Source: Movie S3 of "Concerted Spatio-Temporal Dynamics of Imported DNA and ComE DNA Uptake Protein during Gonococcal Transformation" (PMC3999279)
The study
The authors give live gonococci fluorescently labelled DNA and use single-cell microscopy to study how DNA from outside crosses the outer membrane and what happens to it in the periplasm, the space between the outer and inner membranes. Gonococci are round bacteria, often paired as diplococci that meet at a septum.

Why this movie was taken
It is one of two example time-lapses with long DNA fragments (10 kbp). The cells lack the minor pilin PilV (ΔpilV), a background used because its strong signal is convenient for analysis. The DNA carries the covalently attached dye Cy3, so fluorescence reports the labelled DNA; the cells themselves carry no fluorescent marker. Left panel: brightfield. Right panel: Cy3 fluorescence (epi-fluorescence, shown in grey). One frame per minute, 61 frames, about 60 min; real-time imaging was done at 37 °C. The exact delay between adding DNA and the first frame is not stated. No scale bar is given.

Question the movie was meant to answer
When and where does labelled DNA signal appear on the cell, and how do its position and brightness behave over time?

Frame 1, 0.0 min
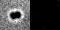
The system is a single gonococcal diplococcus, two round cells still joined at a septum, seen in brightfield as a two-lobed body with a notch on each side where the cells meet. Gonococci are naturally competent. From other work, the type IV pilus machinery is needed for uptake: the minor pilin ComP recognises a short uptake sequence, DNA is thought to enter through the outer-membrane PilQ pore, and the periplasmic protein ComE binds it, probably acting as a ratchet that keeps it from sliding back out. A single strand can then cross the inner membrane through ComA. PilV antagonises ComP-dependent uptake, so its loss probably explains this strain's strong signal. Because Cy3 is attached to the 10 kbp fragments, the movie asks where labelled DNA gathers on the cell and whether it stays, moves or fades. Light microscopy alone cannot separate surface-bound DNA from DNA in the periplasm.

At this point the pair has no detectable store of labelled DNA: Cy3 is dark where the two cells and their septum lie. The few very faint patches away from the cells may be stray DNA or background. Either uptake has not begun, or too few fragments have been captured to rise above the detection limit.

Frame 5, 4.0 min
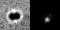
One cell of the pair captures labelled DNA within the first minute and keeps it. A single compact Cy3 focus appears by 1 min at that cell's lateral edge and stays nearly still through 3 min, while fainter patches away from the pair come and go, probably as DNA drifting past. This persistence argues for a tethered or imported fragment rather than a chance collision. A single entry site is probably filling, with ComE binding the DNA as it arrives, but DNA still held outside by pili would look similar.

By 4 min the focus is brighter, broader and less regular, which suggests more DNA has joined it, though a change in focus could contribute. Its centre lies slightly nearer the septum, a shift seen in one frame only and so not yet evidence of transport. A very faint second spot near the same cell's outer end is also unconfirmed. The partner cell shows no clear signal, so accumulation so far is local rather than spread around the envelope.

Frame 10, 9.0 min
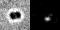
The first cell holds the DNA it gathered by 4 min with little further gain, while that store edges toward the septum. The main Cy3 focus keeps nearly the same signal from 4 to 9 min, so net capture at this site has slowed or paused; small changes in its peak and compactness lie within the focus changes that also make the septal zone pale in brightfield.

The shift suspected at 4 min continues. Measured along the pair's long axis, the focus lay about 60% of a cell length from the septal plane at 1 to 3 min, just under half at 4 min and about a third by 9 min. A roll about the long axis would leave this distance unchanged, so local movement of DNA along the envelope, perhaps with mobile ComE, is plausible. A tilt, or loss on one side balanced by new DNA on the septal side, could look similar.

The faint second spot near this cell's outer end recurs in nearly the same place from 5 to 9 min, so it is probably a real, much smaller DNA store. The dim link between the spots at 7 min does not persist and is no evidence of exchange.

The partner cell still shows no clear signal. Either it has not captured detectable DNA, or the septum keeps the two periplasms from sharing it.

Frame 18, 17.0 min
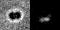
The partner cell now gathers labelled DNA of its own. A faint Cy3 haze reaches its side of the septum at 12 to 13 min, becomes a clear patch along its lateral edge by 14 min, and then holds nearly level, forming a distinct, weaker lobe by 17 min. The pair's total signal rises by about half between 11 and 14 min, which favours fresh capture over simple transfer of DNA already held. The dimmer gap near the septum fits a second uptake site, with ComE probably retaining the DNA there. The first wisps were continuous with the older focus, however, so some spreading between the cells, or long fragments lying across both outside, is not excluded.

The first cell keeps its main store beside the septum, but the focus loses its compact form, becoming wider and less bright at its peak. DNA may be spreading locally within the periplasm, though overlap with the partner's new signal, bleaching or defocus could also change its form. Its small outer-end store persists without clear growth. The partner's earlier darkness therefore reflected late or undetectable capture rather than an inability to take up DNA.

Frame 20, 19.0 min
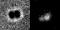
The first cell makes a sudden gain in labelled DNA. Between 18 and 19 min the Cy3 on its side of the septum rises by about four fifths, while the partner's changes only slightly, so the pair's total increases by nearly half. Simple redistribution of the older store could not produce this gain. New DNA has probably entered or become attached, although DNA brought into focus could contribute because the brightfield view also changes.

The added signal fills the region between the store beside the septum and the outer end, where the small second store more than doubles and is no longer separate. Neighbouring uptake sites may be filling, or incoming DNA may be spreading through the periplasm with ComE. The brightest point moves away from the septum relative to the cell, as expected if new DNA joins on the outer side.

The pair shifts slightly as a whole, with no tilt larger than its usual minute-to-minute variation. The shift does not test how firmly the DNA is attached. The sharper division between the cells at 19 min probably reflects focus rather than progress in division. The partner keeps its weaker store, with a dimmer gap still at the septum.

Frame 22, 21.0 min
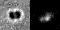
The first cell keeps the DNA gained at 19 min and now holds it over a wider part of its envelope than the original site. The Cy3 extension from the store beside the septum toward the outer end persists for a third minute, as a curved band at 20 min and a broader lobe at 21 min. The cell's total signal stays at its new, higher level after the brightfield view returns to normal, so neither a passing focus change nor a rearrangement of the older store explains it well. Newly captured DNA has probably filled neighbouring sites or spread with mobile ComE; DNA held outside remains possible.

The septal-side store is still the brightest and again stands out at 21 min, so the DNA has not evened out. The partner keeps its weaker store without a clear gain. Signal bridges the septum more strongly at 20 min but dims there by 21 min, giving no evidence of exchange. The sharp cleft seen at 19 min is also gone, supporting a change of focus over progress in division.

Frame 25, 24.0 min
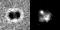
The partner cell opens a second, much faster-filling DNA store on the lateral edge opposite its first. That flank shows only faint haze at 22 min, gains a diffuse Cy3 patch at 23 min, and by 24 min carries a compact focus about as bright as the first cell's main store. The partner's older store stays in place and brightens a little, and the pair's total signal rises by more than half in these two minutes, so fresh capture explains the new focus better than relocation of DNA already held. A separate entry site has probably begun importing, with ComE retaining the DNA, although a clump bound outside by pili would look the same, and sharper focus may add to the brightness.

The first cell also gains signal, by about a third. Its septal-side store persists, the DNA reaching toward its outer end forms a curved band, and a weak signal appears on the flank opposite its first site. Both cells therefore seem to capture DNA in the same short period. The curved band, and the dimmer zone between the partner's two stores, fit DNA confined to the envelope rather than filling the cytoplasm, but do not separate periplasm from outer surface.

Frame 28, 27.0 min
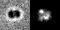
The partner cell keeps its newest DNA store and enlarges it, making it the pair's most prominent focus. From 24 to 27 min the Cy3 focus stays on the same flank and grows broader and rounder, so the earlier brightening was not just a moment of sharp focus. Most of its signal appeared within about two minutes; since then it has grown by about a quarter, as expected if one site captured DNA and continued to import it, with ComE probably retaining it. Its centre has reached the top of the display range, so the true gain may be larger. DNA gathering in an external, pilus-held clump would look similar.

The partner's older store stays weaker and diffuse but also brightens by about a quarter, so the newer site is not growing through transfer from it. The first cell keeps its bright store beside the septum and the curved band toward its outer end, without a clear net gain. Uptake is therefore now concentrated on the partner. The stores keep their arrangement, and nothing yet shows them evening out around either envelope.

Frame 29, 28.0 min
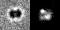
The diplococcus keeps its DNA stores in the same arrangement while the whole pair appears displaced. Both cells and all the main Cy3 signals move together, without a measurable change in the pair's long-axis direction. A shift of the field would look the same, so this movement shows neither pilus pulling nor how firmly the DNA is attached.

The partner keeps its large focus on the same flank with little further growth, and its older store stays weaker. In the first cell, the band toward the outer end looks less distinct and the store beside the septum broader in this frame, without a matching gain or loss of signal. A faint haze runs from the partner's focus toward the septum and the first cell's opposite flank, but the signal on that flank has been present at about this level for several minutes. It is not evidence of new capture or of exchange between the cells.

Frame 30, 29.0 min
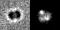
The first cell holds labelled DNA unevenly around its envelope, with no further gain in this minute. The store beside the septum and the signal along the outer side remain the strongest, while the opposite flank carries a weak signal, at about the level it has kept for several minutes. A patch that looks more distinct there at 29 min is therefore not new uptake.

A narrow dimmer zone lies inside the first cell in this single frame, as expected for a rim of DNA in the envelope, but it is shallow and was not clear in the preceding minutes. It is weak evidence that the DNA stays out of the cytoplasm, and a surface coat would look similar.

The pair shifts again as a whole without a measurable tilt. The septal-side store is more compact than at 28 min, making its earlier rounding probably a passing effect of focus. The partner's large focus keeps its signal and stays distinct from its weaker older store, so its DNA has not evened out.

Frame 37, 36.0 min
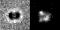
The pair has stopped gaining DNA signal and begins to lose it. No new store appears from 29 to 36 min, and after staying level until about 32 min the Cy3 on both cells falls, by about a sixth overall. The periplasm may be near its capacity, since ComE level limits uptake in other work and a limit of about 40 kb is reported for gonococci (PMC10046745). That would explain the end of the gain but not the loss. Bleaching no longer balanced by uptake, a slow focus change, or removal of labelled DNA from the cells could explain it, and the movie does not separate them.

Both cells keep the same pattern while they dim. The partner's large focus stays on its flank, only briefly stretching toward the septum, and its older store remains weaker. The first cell's signal looks angular, diffuse or crescent-shaped in single frames, but none of these shapes carries over into the next minute, and the average pattern stays put: brightest beside the septum, weaker toward the outer end and opposite flank. The changes are no greater than those in the partner's compact focus, so they are no evidence that its DNA is rearranging.

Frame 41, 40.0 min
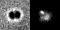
Both cells keep their DNA stores in place while the signal continues to fall. From 36 to 40 min the pair's Cy3 drops by about another seventh, and no new store appears. Both the partner's compact focus and its older, weaker store dim, so this is not DNA moving from one to the other.

The first cell's signal again looks different from frame to frame: rounded beside the septum at 37 min, a curved band at 39 min, a mottled patch at 40 min. These forms do not persist from one minute to the next, so they probably reflect noise and focus rather than DNA moving through the periplasm.

At 40 min the partner's focus becomes narrower and stretches toward the septum just as brightfield resolves two rounder, darker cells with a thin division between them, so focus or a small roll probably contributes to both. The clearer septum is not yet evidence of division. The pale septal zone has also been darkening in brightfield over these minutes, so a slow focus change may account for part of the falling signal.

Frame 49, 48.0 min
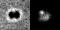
The pair's DNA signal stops falling and settles at a lower level. Cy3 drops a little further to about 43 min, then stays nearly constant to 48 min at roughly 60% of its level near 28 min. Bleaching alone should have continued at a similar rate, so the levelling points to bleaching now balanced by slow uptake, to the end of a focus change, or to a remaining fraction of DNA that is held more stably. The movie does not decide between these.

Both cells keep the same stores. The partner's main focus is compact and round again by 41 min and, apart from a brief elongation at 43 min, stays on the same flank. The division line also disappears after 40 min, confirming that it came from focus or pose rather than septation. The partner's older store persists but is about a third weaker than at 29 min.

The first cell's signal still varies in form, from patchy to rounded to band-like, without any form lasting into the next minute, so its DNA is not shown to move. At 48 min its signal joins the partner's older store across the septum, but one blurred frame does not show exchange.

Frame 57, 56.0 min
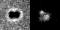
Both cells hold their DNA stores at a steady level, with no new store and neither gain nor loss of Cy3 from 48 to 56 min. The earlier decline has not resumed. Such retention fits DNA bound by ComE in the periplasm, although bleaching balanced by slow uptake would also look level, and surface-tethered DNA could persist as well.

The partner keeps its compact focus on the same flank. Its slight stretch toward the septum at 56 min resembles earlier passing elongations and is not yet spreading. The first cell's signal again looks like a band, a rounded patch or a broad patch in different frames, but these forms do not last from one minute to the next and the average pattern is unchanged. Movement of its DNA is therefore not shown, though brief shifts within a minute would be missed.

A dim gap separates the partner's weak older store from the first cell's DNA at 53 min, so the bridge at 48 min was probably blur or overlap, not lasting exchange. The septal notches vary without progressive deepening, giving no sign of division.

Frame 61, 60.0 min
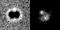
The pair ends the hour still holding its labelled DNA in unequal local stores, with no new store and a steady Cy3 level over the last minutes. That level is about 60% of the maximum near 28 min and has hardly changed since about 43 min. The partner's focus stays compact on the same flank and is round again by 60 min, so its stretch at 56 min was not spreading. Its older store remains weak.

The first cell shows a slanted band at 57 min and a small bright spot beside the septum at 60 min. The spot lies near the original capture site, but such forms have not lasted between frames, so it is no evidence of condensation. Weak signal remains on the opposite flank. The pair is scarcely longer than at the start and its notch has not clearly deepened, so neither growth nor division has visibly changed how the DNA is shared.

Overall, local capture in steps, a period of loss and then steady retention fit a periplasmic reservoir in which ComE holds imported DNA. This movie alone cannot exclude surface-tethered DNA, tell bleaching from removal of DNA, or show whether any strand crosses the inner membrane.

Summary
Gonococci capture DNA with type IV pilus machinery. From other work, DNA passes through PilQ into the periplasm, where ComE binds it. This diplococcus starts without detectable Cy3 at 0 min. One cell captures DNA by 1 min at its lateral edge and gains more by 4 min; that store then changes little in signal through 9 min while edging toward the septum. A small second store lies near the cell's outer end. The partner gains a weak store at 12 to 14 min. At 19 min the first cell's signal jumps by about four fifths, spreading toward its outer end, and at 22 to 24 min the partner gains a compact store on its opposite flank while the first cell brightens too. Signal peaks near 28 min. From about 32 to 43 min both cells lose Cy3, to roughly 60% of the peak, and then hold level to 60 min with the same arrangement of stores. This probably reflects a ComE-held periplasmic reservoir that has stopped gaining DNA, but bleaching and focus may shape the decline.

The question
The movie answers this partly. It shows clearly that DNA appears locally and at different times: on the edge of one cell by 1 min, then on the partner by 14 and 24 min. Cy3 rises in steps (4, 12 to 14, 19 and 22 to 24 min) until about 28 min, falls until about 43 min and then stays level. Apart from the early drift of the first store toward the septum, the main stores keep their places through 60 min (compare 27, 40 and 60 min) and never even out. The true lag is unknown because the DNA addition time is unstated. The images cannot separate periplasmic from surface DNA, and shifts of the whole pair do not test how firmly DNA is held, because a field shift would look the same.

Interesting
First, the joined cells start uptake at least 11 min apart, and no lasting exchange across the septum is seen. They may have separate periplasms and independently active machines. In another pair given 10 kbp DNA (Movie S2), one cell also fills well before its partner. I am confident of the delay and moderately of the separation. Bleaching one cell's DNA and watching for recovery from its partner would test it.

Second, the gains come in abrupt steps separated by level periods, including a bright store formed on the partner within about two minutes. Single long fragments, several arriving together, or an external clump could explain this. A reported gonococcal limit of about 40 kb (PMC10046745) would be only about four such fragments, so visible steps are plausible. I am confident of the steps but not their cause. Labelled PilQ, DNase treatment and calibrated single-fragment brightness would help.

Third, the signal falls for about ten minutes and then stops falling. Steady bleaching alone does not predict the halt. Removal of part of the labelled DNA, renewed slow uptake or a focus drift could explain it; the brightfield view changes over the same minutes, so confidence is low. Repeating the movie with sparser illumination, focus locking and washed-out DNA would separate these.

